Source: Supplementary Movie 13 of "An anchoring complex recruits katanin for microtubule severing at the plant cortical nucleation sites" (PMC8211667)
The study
The authors film fluorescently tagged proteins in living Arabidopsis thaliana cells to ask how new microtubules, formed at nucleation sites on existing microtubules at the cell cortex, are held there and released. They study Msd1 and Wdr8, which form a complex, and katanin, a microtubule-severing enzyme.

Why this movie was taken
To follow katanin and Msd1a together in the same wild-type interphase cell, probably a cotyledon pavement cell. Katanin is seen as GFP-KTN1 (its p60 catalytic subunit) and Msd1 as Msd1a-mCherry. Green is most likely GFP-KTN1 and magenta Msd1a-mCherry, as in another figure of the paper; the colour key for this movie was not available. Microtubules are not labelled. One panel, a small, strongly enlarged and noisy confocal field. The printed clock runs from -20 s to 64 s, which over 43 frames is 2 s per frame; what sets 0 s is not known. Scale bar probably 2 µm.

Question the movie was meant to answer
Do katanin and Msd1a particles appear at the same places on the cell cortex, and if so, when does each appear and disappear?

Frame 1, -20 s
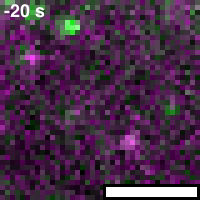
This is the cortex of an interphase Arabidopsis cell, probably a cotyledon pavement cell, where microtubules lie just beneath the plasma membrane and form without a centrosome. From other work, γ-tubulin ring complexes dock mostly on the sides of existing microtubules and nucleate daughters, often as branches. The Msd1-Wdr8 complex arrives right after them, holds the daughter's minus end, and is needed to bring katanin there (PMC10095862). Katanin, whose p60 subunit KTN1 is an AAA ATPase that pulls tubulin out of the lattice, then cuts many daughters free at their base. A freed daughter can move away by treadmilling. The movie asks whether Msd1a and katanin gather at the same site, and in what order.

At -20 s the two proteins sit mostly apart. The brightest GFP-KTN1 particle has no clear Msd1a-mCherry partner. Of two distinct Msd1a particles, one lies about 1 µm from it with no convincing katanin, and the other carries at most a weak katanin signal. A fainter katanin spot lies elsewhere. Msd1a with little katanin would fit a nucleation site not yet being severed, and katanin alone could be at a microtubule crossover, which it reaches without Msd1-Wdr8 (PMC10095862). With microtubules unlabelled, both readings are guesses. Between the particles, the weak speckle is mostly noise, perhaps over unbound cytosolic protein.

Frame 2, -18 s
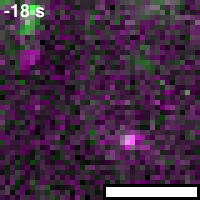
Katanin turns over within a single 2 s interval here, while both Msd1a sites hold their places. The brightest GFP-KTN1 particle is gone, as is the fainter katanin spot, and an elongated katanin patch now lies roughly 0.6 µm from the dimmer Msd1a particle, near where weaker signal was already present. If the lost particle had moved there, it would have travelled about 1 µm in 2 s, or 0.5 µm/s, about four times the 0.12 µm/s measured for growing microtubule ends in cotyledon cells (PMC5443160). Unbinding at one place and binding at another, or a particle drifting through the cytoplasm, is therefore more likely than transport on a growing end. A visit this short gives no evidence of severing, and makes the crossover reading of that particle weaker.

The two Msd1a particles stay put, as expected if they are anchored at nucleation sites. The brighter one gains GFP-KTN1 in its core: the two signals peak within about 0.1 µm of each other, and the katanin is well above the surrounding noise. Katanin has probably visited this nucleation complex, though one frame cannot show how firmly it binds.

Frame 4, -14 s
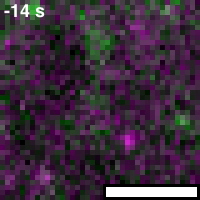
Katanin's first visit to an Msd1a site ends, and that site is the only one of the two that holds through this interval. GFP-KTN1 still overlaps the brighter Msd1a particle at -16 s but is absent at -14 s, so katanin stayed about 4 s and left Msd1a in place. The particle keeps its position to within about 0.1 µm, as expected for Msd1a on a docked nucleation complex that was sampled but not released.

The other Msd1a particle disappears between -18 and -16 s, while the katanin patch next to it lasts until -16 s and has largely faded by -14 s. Because katanin never clearly overlapped that particle, its loss is not evidence of severing. Msd1a may have unbound, or the particle may have left the focal plane. My earlier reading of both particles as anchored now holds only for the surviving one. Elsewhere katanin shows a diffuse patch and a compact spot over 1 µm from this site, consistent with continued transient binding or drift.

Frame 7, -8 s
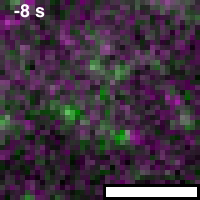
Katanin returns to the surviving Msd1a site, now beside the particle rather than over it. After the overlap at -18 and -16 s, no clear GFP-KTN1 showed there from -14 to -10 s, while Msd1a dimmed but stayed within roughly 0.1 µm of its place. At -8 s a compact katanin spot sits about 0.2-0.3 µm away, with a paler edge where the two signals meet. That is close to the resolution limit, so katanin could be on the same branch junction or a neighbouring stretch of microtubule. A return to the same place favours a real katanin target, but one frame shows neither stable binding nor severing, and because both proteins were here from the start, this site cannot tell which came first.

Katanin also holds two other positions. One spot builds up from -12 to -8 s about 1.4 µm from the Msd1a site, with no clear Msd1a partner, and probably marks binding to a microtubule, perhaps at a crossover. The compact spot I called transient or drifting at -14 s stays put throughout, so it too is more likely bound.

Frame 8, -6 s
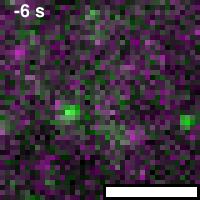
Katanin's contact with the Msd1a site does not hold, so the visit at -8 s was brief, with no sign that it released the nucleation complex. The compact GFP-KTN1 spot beside the site is gone within 2 s, leaving a weak, spread-out signal on the same side, while the Msd1a particle stays in place. Katanin may have sampled the junction or a nearby microtubule and let go before enough subunits gathered to cut. In other work p60 katanin severs as hexamers, but subunit number cannot be read here.

Katanin is steadier at its other two positions. The spot about 1.4 µm from the Msd1a site holds and looks more concentrated, and the long-lived spot on the site's opposite side brightens in place. Both fit katanin bound at fixed microtubule positions, perhaps crossovers. Faint Msd1a flanks the first but is too close to noise to call recruitment, as is a single-frame Msd1a spot far from both.

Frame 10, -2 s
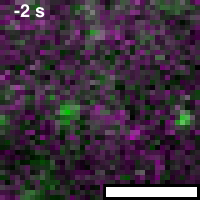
Little changes, and the system remains partitioned: Msd1a holds its site without clear katanin, while katanin holds two sites without clear Msd1a. The weak GFP-KTN1 signal beside the Msd1a site shrinks to a pale patch at -4 s and is no longer distinct at -2 s. The Msd1a particle flickers but keeps its place, about 18 s after the movie began. This strengthens the view that katanin's visit at -8 s ended without dislodging the nucleation complex, if that is what Msd1a marks here.

Both katanin spots stay within about 0.1 µm of their positions, the one farther from the Msd1a site having dimmed somewhat since -6 s. They have now lasted roughly 10 s or more, which favours microtubule-bound katanin over drifting particles. Whether either is cutting cannot be told without labelled microtubules. A diffuse Msd1a patch between the Msd1a site and the dimmer katanin spot at -2 s is a single-frame change and could be noise.

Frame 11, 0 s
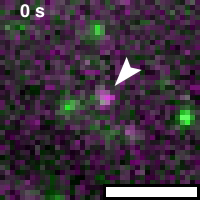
A new Msd1a particle appears at the cortex, about 1 µm from the older Msd1a site and 0.8-0.9 µm from the nearest katanin spot. No distinct particle was there at -2 s, so Msd1a became visible within one 2 s interval. Direct binding from the cytosol, or arrival with a γ-tubulin complex docking on a microtubule, is likely; entry into focus is also possible. The authors' arrowhead points at it, so 0 s probably marks its appearance. The diffuse Msd1a patch at -2 s lay roughly 0.4 µm away, so a link is only a guess.

The particle's paler flank hints at some GFP-KTN1, but one noisy frame cannot show whether katanin arrived with Msd1a. The older Msd1a site persists at about the same strength as at -2 s but looks paler, a hint that katanin is coming back to it.

Katanin keeps both its established positions, the one farther from the new particle brightening again, so its earlier dimming was not lasting loss. A third katanin spot sharpens about 1.5 µm from the new particle, where weaker signal was already present.

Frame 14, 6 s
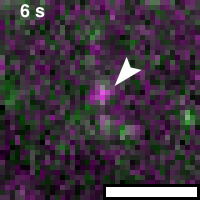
Msd1a is now held at the new site: the marked particle appears in all four frames from 0 to 6 s, shifting by no more than about 0.15 µm. That favours docking on a microtubule, probably with a nucleation complex, over a particle drifting through. Katanin has not clearly joined it. A weak GFP-KTN1 flank at 4 s does not persist, so the hint of joint arrival at 0 s is weaker, and the site may not yet be a target for severing.

At the older Msd1a site katanin returns for longer than before. GFP-KTN1 overlaps the Msd1a particle at 2 and 4 s and lies within about 0.2 µm of it at 6 s. Msd1a is still strong at 4 s but has dropped to less than half by 6 s, so this nucleation complex may be starting to let go while katanin is present. One dim frame is not yet loss.

Elsewhere katanin lets go. The spot about 0.8 µm from the new particle stays strong until 4 s and is lost by 6 s, after well over 10 s in place. It may have unbound after cutting, or without cutting. The third spot fades by 4 s, so it was a brief visit, while the far spot persists but dims.

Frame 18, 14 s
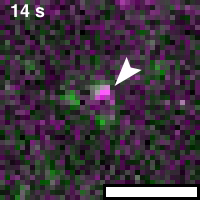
Msd1a is lost from the older site while it stays docked at the marked one. At the older site Msd1a is no longer distinct at 8 s, apart from a doubtful trace at 10 s, and katanin is gone from it by 10 s. This follows the katanin overlap from 2 to 6 s, so release after severing is possible there, though unbinding or bleaching fits as well.

The marked Msd1a particle is present in every frame from 0 to 14 s. It flickers, dim at 8 and 12 s and strong at 10 and 14 s, but moves no more than about 0.15 µm, which strengthens the anchored-nucleation-complex reading. GFP-KTN1 may be starting to join it: a pale core or flank recurs, clearest at 10 and 14 s and about 0.1 µm to the same side of Msd1a. It is still weak, so recruitment is only probable. If real, katanin follows Msd1a by roughly 8-10 s, with no sign of release yet.

Nearby, katanin recurs about 0.6-0.7 µm from the particle, clear at 8 s and weaker to 14 s, suggesting binding or repeated rebinding on a neighbouring microtubule. Another spot appears at a similar distance at 14 s, so far in one frame. The far katanin spot is gone by 8 s.

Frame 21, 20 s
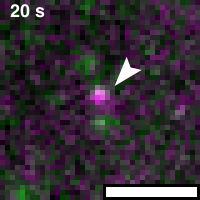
Msd1a remains docked at the marked site, now for 20 s, while katanin samples it only weakly and binds more strongly around it. The Msd1a particle is present in every frame and shifts by only about 0.15 µm, no sign yet of release. The paler flank at 14 s weakens at 16 s, is absent at 18 s and returns at 20 s about as strong as at 10 s. GFP-KTN1 is therefore not building up there steadily; brief, repeated sampling of the nucleation complex fits better than lasting recruitment.

Of the two neighbouring katanin spots, the one that has recurred since 8 s, about 0.6 µm away, is weak at 16 s, peaks at 18 s and dims somewhat by 20 s, suggesting exchange of katanin on a nearby microtubule. That is too far to be the same diffraction-limited spot, though it could lie on the same microtubule. The spot first seen at 14 s proves real, staying at similar strength through 18 s, and is gone by 20 s, probably by unbinding. A diffuse patch on another side at 20 s is so far one frame.

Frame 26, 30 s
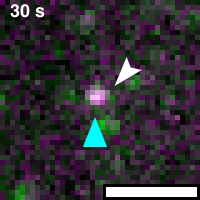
Katanin now appears at the docked Msd1a particle itself, the strongest overlap so far at this site. GFP-KTN1 first makes a short visit at 24 s, nearly as strong and within about 0.1 µm of Msd1a, but Msd1a dominates again at 26 and 28 s. At 30 s both signals are strong together and centred on the same point, giving the particle a pale core. A new arrowhead marks this frame, probably the authors' call of katanin arrival. If so, katanin joins about 30 s after Msd1a, preceded by brief visits, which fits a complex already docked before the severing enzyme settles on it. Msd1a also brightens from its dim state at 28 s, so better focus may contribute, and one frame cannot establish stable binding. The particle has not left its position, so there is no sign of release.

Around it, katanin keeps exchanging. The neighbouring spot about 0.6-0.7 µm away weakens at 22 s and is compact again by 28 s, while another on the opposite side is clearest at 28 s. The diffuse patch seen at 20 s was transient.

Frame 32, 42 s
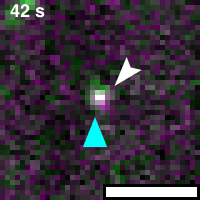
Katanin now stays on the docked Msd1a site. GFP-KTN1 overlaps the Msd1a particle in all seven frames from 30 to 42 s, where before it only came and went, and the two signals lie on average within about 0.05 µm of each other. The amount varies: it is lowest at 40 s, by roughly a third, and highest at 42 s. At 40 s both spots are broader, so slight defocus may explain part of that dip, and there is no need to suppose that katanin left and came back. This sustained overlap over 12 s makes the arrival at 30 s convincing.

The particle stays within about 0.1 µm of its place, so the nucleation complex it probably marks has not been released. From other work, several katanin hexamers seem to gather before a microtubule breaks (PMC10095862). The high signal at 42 s would fit such a build-up at the branch base, although one frame carries it.

The neighbouring katanin spot 0.6-0.7 µm away, partly hidden by the authors' marker, weakens and is not distinct at 42 s. A more distant one, steady from 30 to 36 s, is lost by 38 s, so katanin's lasting focus is now the Msd1a site.

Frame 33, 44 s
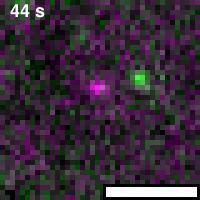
Katanin leaves the docked Msd1a particle between 42 and 44 s, and Msd1a may be starting to come loose. GFP-KTN1, at its strongest in the shared core at 42 s, is gone to within the noise at 44 s, while Msd1a stays bright, so lost focus is unlikely to explain katanin's departure. The Msd1a particle now lies about 0.25 µm from its 42 s position, more than its usual jitter of up to 0.15 µm. This is the first hint of release after katanin's stay. It is too far in 2 s for a cut minus end shortening at its usual 0.02 µm/s (PMC5443160), so a loosened end swinging, or a particle coming off, is more likely if the shift is real. One frame cannot separate that from drift or noise, or from a different Msd1a particle. Both of the authors' arrowheads vanish here, including the one that had marked Msd1a alone since 0 s, so they may already count Msd1a as gone from its site.

A compact katanin spot appears about 1 µm away without clear Msd1a. Travelling there would require about 0.5 µm/s, so fresh binding on another microtubule is more likely than carriage on a growing or treadmilling microtubule end.

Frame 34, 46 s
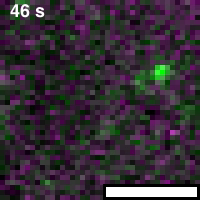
Msd1a now disappears from the marked site, completing an order of loss in which katanin goes first and Msd1a follows about 2 s later. The particle was bright at 44 s, after roughly 44 s at or near this place, and neither protein stands out there at 46 s. This fits katanin cutting the daughter at its base and the nucleation complex then being released with its Msd1a, but no cut end can be seen. Katanin elsewhere stays sharp, so a general loss of focus is unlikely. Msd1a has also dipped and recovered here before, so its absence needs to last.

The katanin spot seen nearby at 44 s is replaced by one about 0.5 µm farther away, with weak GFP-KTN1 left at the old position. One particle would need about 0.25 µm/s, faster than typical cortical microtubule growth, so unbinding and rebinding, or drift, is more likely. My reading of that spot as fresh binding to a microtubule is therefore weaker.

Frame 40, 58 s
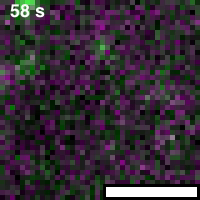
Msd1a's loss from the marked site now looks lasting, with no distinct particle returning there from 48 to 58 s. Its earlier dips recovered within a frame or two, so a 12 s absence (counting 46 s) is better explained by departure of Msd1a, probably with its nucleation complex, after katanin's visits. Bleaching of a few mCherry molecules remains possible, and no free microtubule end is visible. Katanin does not build up again there either, as expected if its target is gone.

Katanin keeps sampling elsewhere. The bright GFP-KTN1 spot drops sharply by 48 s, but weak signal recurs there, strengthens at 56 s and is lost by 58 s. I leaned too far toward drift at 46 s: a repeatedly occupied place suggests rebinding to a fixed stretch of microtubule. A pale Msd1a overlap there at 48 s does not last as a clear particle. Two other katanin positions, one diffuse from 54 s and one compact from 56 s, persist to 58 s without clear Msd1a.

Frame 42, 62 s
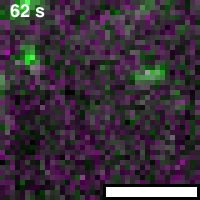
Katanin concentrates at two places on the cortex away from the marked site, while Msd1a stays absent there. No distinct Msd1a particle returns at 60 or 62 s, extending its loss to 16 s from 46 s and further supporting departure rather than flicker.

One GFP-KTN1 position, diffuse at 58 s, becomes compact by 60 s and brighter by 62 s, moving only about 0.15 µm. More katanin has probably bound to a fixed stretch of microtubule. About 2.7 µm away, katanin comes back within about 0.3 µm of the place it occupied repeatedly from 46 to 56 s and had left at 58 s, now as an elongated patch at 60 and 62 s. At roughly 0.5-0.6 µm long it exceeds a single diffraction-limited spot, so several molecules or neighbouring particles may lie along a microtubule or around a crossover. Its return after a gap strengthens the reading of rebinding to a fixed target.

Pale pixels beside both are too weak and brief to establish Msd1a recruitment. Katanin can therefore gather without clear Msd1a, though neither patch shows that cutting occurs. The small katanin spot between them at 58 s is gone by 60 s.

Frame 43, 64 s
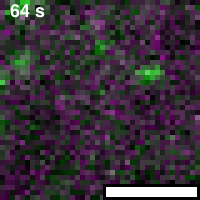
Katanin holds both of its late positions, one of them more weakly, while the marked site stays without a distinct Msd1a particle, 18 s after its loss at 46 s. The GFP-KTN1 spot that had sharpened by 62 s drops by about a third, back to roughly its 60 s level, and shifts about 0.15 µm. It has been occupied since 54 s, so the peak was brief but the binding place remains, as expected for katanin exchanging on a fixed stretch of microtubule. The elongated patch keeps its place and its core stays bright, as expected for katanin held along a microtubule or at a crossover, still without clear Msd1a. A weak katanin spot between them lies where one stood at 56 and 58 s, so it may be rebinding there. Faint Msd1a patches are single-frame signals near noise.

Overall, Msd1a appeared at the marked site first, katanin made brief visits and then stayed from about 30 to 42 s, and then katanin and Msd1a were lost in turn. That order fits katanin-driven release of a nucleation complex, but it is one closely marked site, and severing itself was not visible.

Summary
Cortical microtubules in this interphase cell probably form at γ-tubulin complexes docked on older microtubules. From other work, Msd1-Wdr8 holds the daughter at these sites and is needed to bring katanin there, which then cuts the daughter free (PMC10095862). Here the two proteins were mostly apart at first. One Msd1a site present at -20 s received katanin at -18 and -16 s and again nearby at -8 s without being lost; katanin overlapped it once more from 2 to 6 s, and Msd1a had gone by about 8 s. At 0 s a new Msd1a particle appeared and stayed within about 0.15 µm, as expected for a docked complex. Katanin visited it weakly at times from about 10 s, strongly but briefly at 24 s, and then in every frame from 30 to 42 s, highest at 42 s. By 44 s katanin had left while Msd1a remained bright, about 0.25 µm away. Msd1a was gone at 46 s and did not return by 64 s. Katanin meanwhile bound and left other cortical places without clear Msd1a. The order fits cutting followed by release, but unlabelled microtubules leave severing unseen.

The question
Partly. Katanin and Msd1a clearly shared the marked site. Msd1a appeared there at 0 s, katanin overlapped it without a break from 30 to 42 s, katanin was lost by 44 s and Msd1a by 46 s. The frames from 30 to 42 s show the overlap, those at 44 and 46 s the sequential loss, and 48 to 64 s the lasting absence. Katanin leaving before Msd1a rests on the single 44 s frame, where the authors have already removed both markers; they may count the two as lost together. The older site shows a weaker overlap at -18 to -16 and 2 to 6 s. Many other particles did not share a site. Two noisy sites cannot give typical timing, 2 s sampling makes the gap between losses approximate, and the protein order depends on the channel assignment, which agrees with another movie of the paper that shows Msd1a-mCherry in the same display channel.

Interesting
Katanin on the marked Msd1a particle was highest at 42 s, one frame before it left. Other work suggests that several hexamers gather before breakage (PMC10095862), and this would fit. Confidence is low, because one frame carries the peak and brightness varied with focus. Faster imaging with a steady focus reference, comparing wild-type with ATPase-dead KTN1, could test this.

Katanin held places without clear Msd1a, for about 10 s or more around -12 to 4 s, and returned repeatedly to one place from 46 to 64 s. These may be crossovers, where katanin does not need Msd1-Wdr8 (PMC10095862), or nucleation complexes with too little tagged Msd1a to see. The binding is fairly certain, its meaning is not. A third label for microtubules or γ-tubulin would separate these readings.

The older site tolerated katanin for about 4 s early on but lost Msd1a during or just after a second visit of about 4-6 s. Visits may often fail before one succeeds, although bleaching or chance could explain the loss. Confidence is low. Msd1a lifetimes with and without katanin visits, in wild type and katanin mutants and at many sites, would test it.

